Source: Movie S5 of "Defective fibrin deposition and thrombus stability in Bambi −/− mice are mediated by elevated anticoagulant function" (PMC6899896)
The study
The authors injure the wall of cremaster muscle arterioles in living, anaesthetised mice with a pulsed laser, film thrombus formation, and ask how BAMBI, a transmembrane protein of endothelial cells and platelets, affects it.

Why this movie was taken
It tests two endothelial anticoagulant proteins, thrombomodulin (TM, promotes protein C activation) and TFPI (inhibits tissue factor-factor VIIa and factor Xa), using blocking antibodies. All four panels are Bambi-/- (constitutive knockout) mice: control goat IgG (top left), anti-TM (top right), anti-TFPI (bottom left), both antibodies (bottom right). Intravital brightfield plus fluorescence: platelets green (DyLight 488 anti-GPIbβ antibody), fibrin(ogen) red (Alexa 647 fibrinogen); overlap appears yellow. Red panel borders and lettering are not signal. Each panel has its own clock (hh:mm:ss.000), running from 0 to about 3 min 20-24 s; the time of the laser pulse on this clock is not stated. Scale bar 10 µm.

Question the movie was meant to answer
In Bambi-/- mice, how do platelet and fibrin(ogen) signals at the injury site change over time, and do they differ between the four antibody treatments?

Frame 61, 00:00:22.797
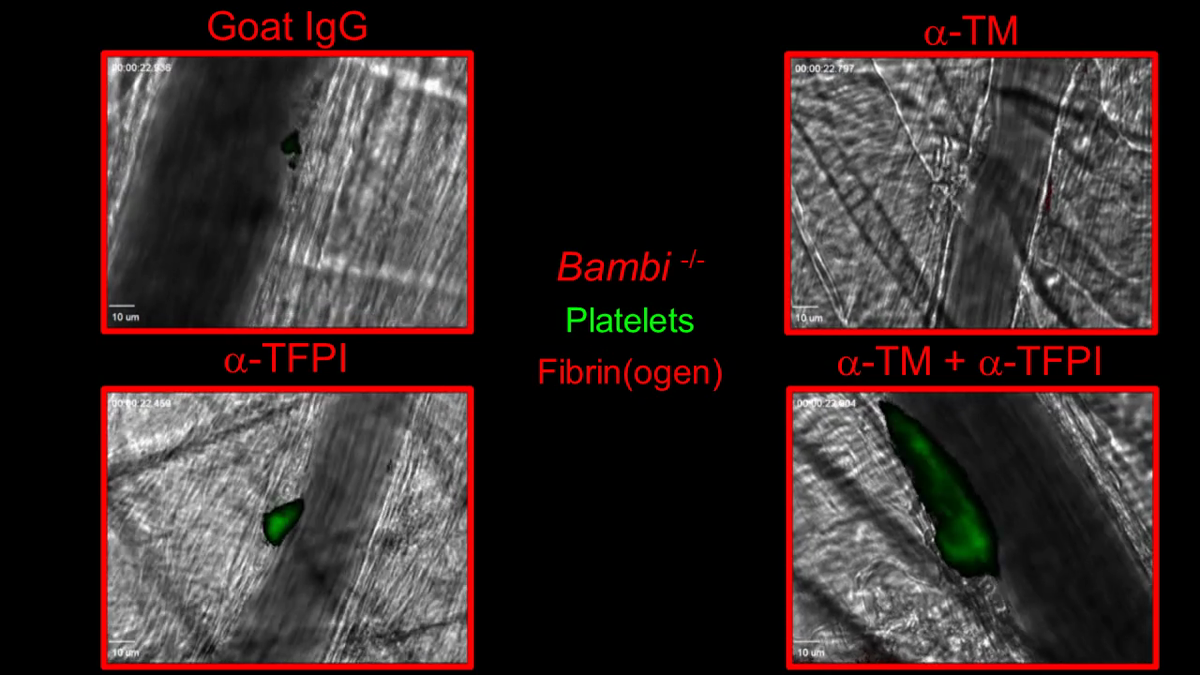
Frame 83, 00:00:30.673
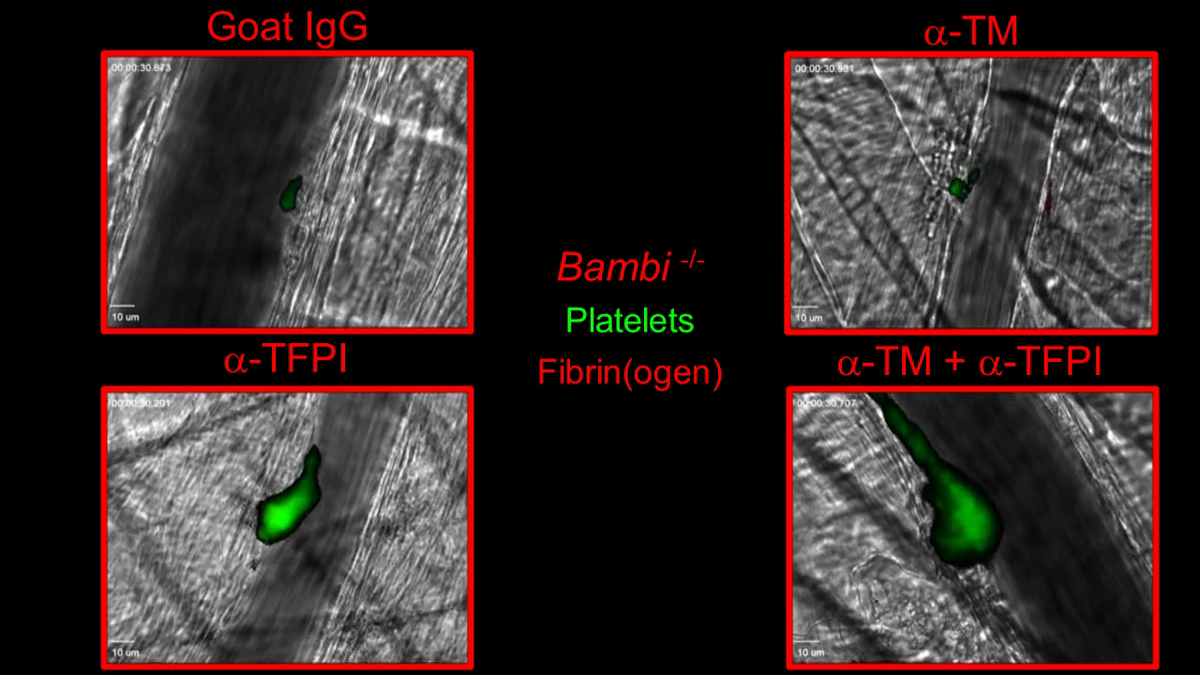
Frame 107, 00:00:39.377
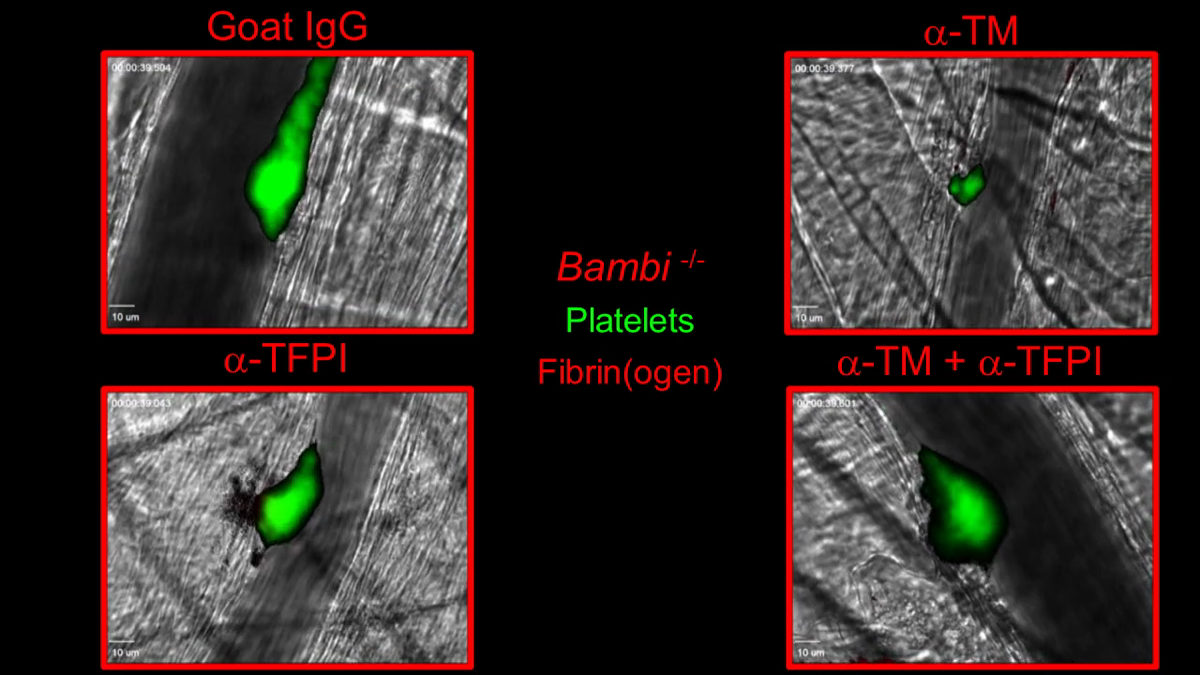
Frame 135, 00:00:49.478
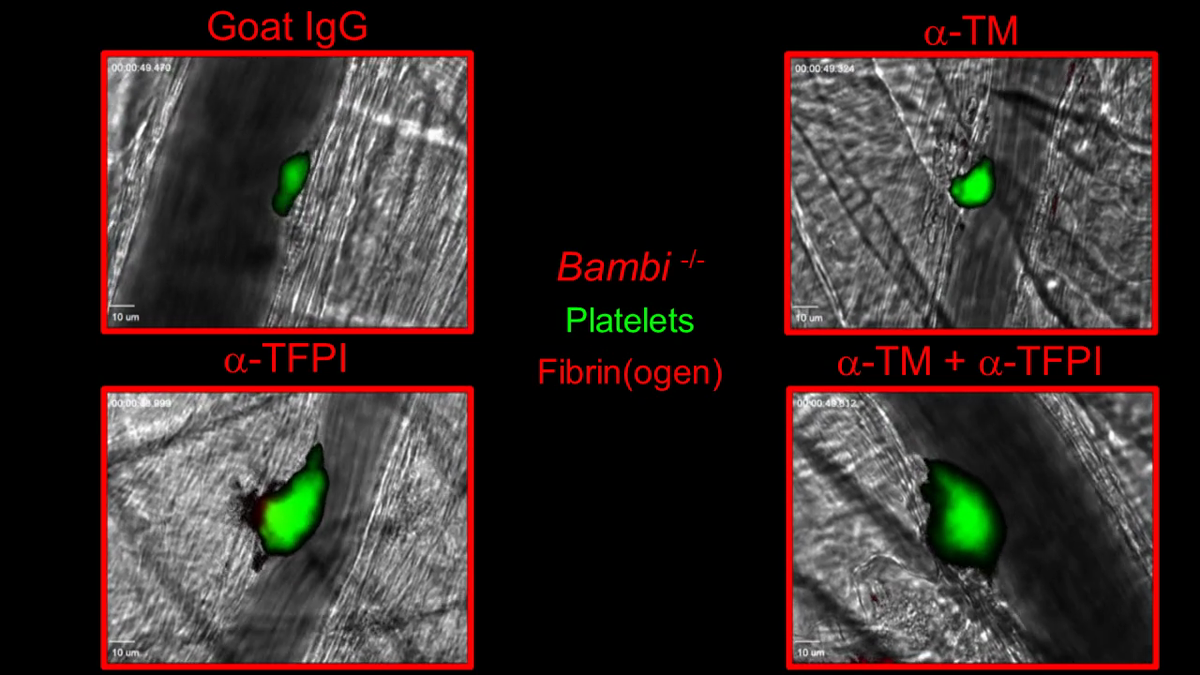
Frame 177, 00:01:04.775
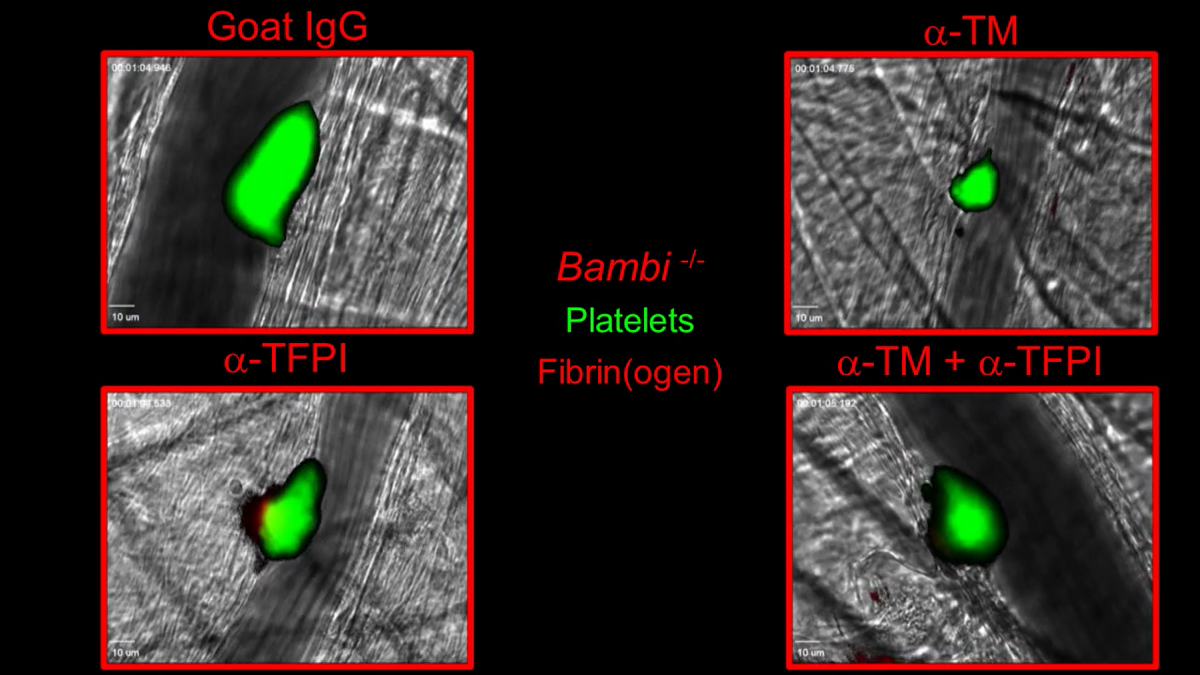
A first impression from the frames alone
The stable thrombi may be plugs set in a deeper wall wound, while the IgG thrombi are luminal. Seen: anti-TFPI signal, particularly fibrin(ogen), extends beyond the lumen edge into wall and tissue, and the anti-TM injury has conspicuous debris on its tissue side. The IgG platelets sit mainly along the luminal face of a wider vessel. Established: deeper injury exposes more perivascular tissue factor and collagen. Inference: injury depth and a mechanical foothold could explain both fibrin(ogen) and anchorage without the antibody, a specific confound beyond calibre.

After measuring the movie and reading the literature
Laser wounds look unequal, but fibrin ignores size
In these example clips the laser wounds look different from one another, and clots that stay attached tend to sit in more visibly disrupted vessel walls, but that trend cannot be separated from genotype or drug, and wound appearance does not predict how much fibrin forms.

The first reader proposed that the firmly held clots in antibody-treated mice are plugs in a deeper wall wound, and that depth could explain fibrin and anchorage without the antibody. Depth and leakage cannot be measured here, and each treatment is one injury, so cause is untested.

The wounds do differ. In anti-TM, refractile debris appears on the tissue side at frame 58, before platelets, and persists. Anti-TFPI has a small wall pit at frame 52. IgG shows a modest edge disruption: 69 µm² of changed brightfield against 132-199 µm² in the other three (chance 13; two scores include coloured pixels). First platelets lie further out in 3 of 3 antibody panels (0.60-0.92 outside the edge versus 0.29).

A lasting luminal-versus-plug contrast is not established. By frames 150-210 IgG and anti-TFPI platelets are similar (31% and 33% outside), but a rejected registration gave IgG only 2-5%, and the IgG edge remains the least certain.

Fibrin is the clear difference: absent in IgG, 89-100% outside the edge in the antibody panels. Wall-side fibrin is not special to these wounds; it occurs in 6 of 6 overlay-checked panels, wild type included, and matches fibrin in the stable core at the injury site in another laser model. In anti-TFPI it passes threshold about 20 s after platelets and spreads outward from 5 to 14.5 µm, so its late depth is not the starting wound depth.

Wound appearance does not order fibrin. Anti-TM has the most debris and 27 µm² of fibrin; anti-TFPI has a pit and 426 µm². In Movie S2 a Bambi-/- vessel shows a dark extramural plume, perhaps leaked blood, makes no fibrin and loses its clot.

For anchorage the confound stays open. Disruption reached 100 µm² in 8 of 9 clips that kept platelets and 2 of 7 that lost them (AUC 0.78, approximate p 0.06). A peak-change score gave only about 0.63, and Movie S1's wild-type clot stays with little visible debris. Retained and lost clips also differ almost completely in genotype or drug.

The paper used 5-15 pulses at 65-75% intensity, reports genotype blinding, and gives no wound score in what I read. Its cohorts show the same main fibrin effect of blocking TFPI. Figure 7A shows different IgG and anti-TM injuries, and its anti-TM clot nearly vanishes at 60 s.

Conclusion: unequal, unscored wounds are seen, a known weakness of the model. They might help platelets hold, but do not replace thrombin control as the likelier explanation for fibrin.

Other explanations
A. Deep plug explains both fibrin and anchorage (first reader). For: debris precedes platelets; first platelets lie further out in 3 of 3 antibody panels. Against: debris and fibrin out of order among treated panels; Movie S2 Bambi-/- has 255 µm² of extramural dark change, no fibrin, and loses its clot. 7%.
B. Disruption helps anchorage, not fibrin. For: retained 9 versus lost 7 clips, median changed area 120 versus 58 µm², rank AUC 0.78, approximate p 0.06, by hand; the fixed 1-SD area gives AUC about 0.87. Against: the peak-change score from the same call gives only about 0.63; retained/lost was defined after seeing the data; several scores include coloured pixels; and 9 of 9 retained clips are BAMBI-sufficient without hirudin, or antibody-treated, while 6 of 7 lost clips are BAMBI-deficient without blocking antibody, or hirudin-treated, so wound and biology are almost fully confounded. 30% as a contributor.
C. Projection and overlay: opaque colour, focus change, and bulge of a round vessel. Cannot make debris appear between two successive frames, but could make much of the apparent extramural platelets. 20% as main cause of the latter.
D. Clip selection. The Figure 7A Bambi-/- IgG and anti-TM rows look like different injuries from the movie; that anti-TM thrombus nearly vanishes at 60 s, while the movie's stays above 0.35 of maximum area. 60% that it exaggerates the contrast.
E. Wall distension or contraction. Not testable.

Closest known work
PMC8913794 (opened, passages) is nearest: a scanning-laser mesenteric vein model built to reduce variability; it tests injury size and finds fibrin almost exclusively in the stable core at the injury site with platelets in the changing periphery. Same: injury size as a variable, fibrin at the base. Differs: veins, no BAMBI/TM/TFPI, no debris score per injury in the passages read. PMC6899896 (source, opened): same injuries and cohorts, no wound score found. PMC8445961 (abstract only): jugular puncture thrombi capped by extravascular platelets. PMC3585719 (title and abstract opening only): erythrocyte extravasation after arterial injury in Bambi-/- mice. Left as new: only the count that visible disruption accompanies retention in this paper's clips (8 of 9 versus 2 of 7), confounded.

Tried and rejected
Fixed-reference registration: ±45 px window saturated and aliased on muscle stripes; it gave results less favourable to my reading (IgG platelets 0.02-0.05 outside; Movie S2 wild-type late fibrin 0.46 outside against 1.00). Automatic hit detection: infinities on repeated frames, so hit frames were picked by eye. First heavy tracker: no output; replaced. WT IgG positions rejected because the overlaid edge drifted off. Movie S2-S4 tracked edges were not overlaid, so their depths are not counted. Movie S1 viewed only: its wild-type clot stays with little visible debris, which is against the disruption-retention link; its knockout clot lies near the lumen edge and is lost. Literature searches found no paper scoring wound debris against retention.

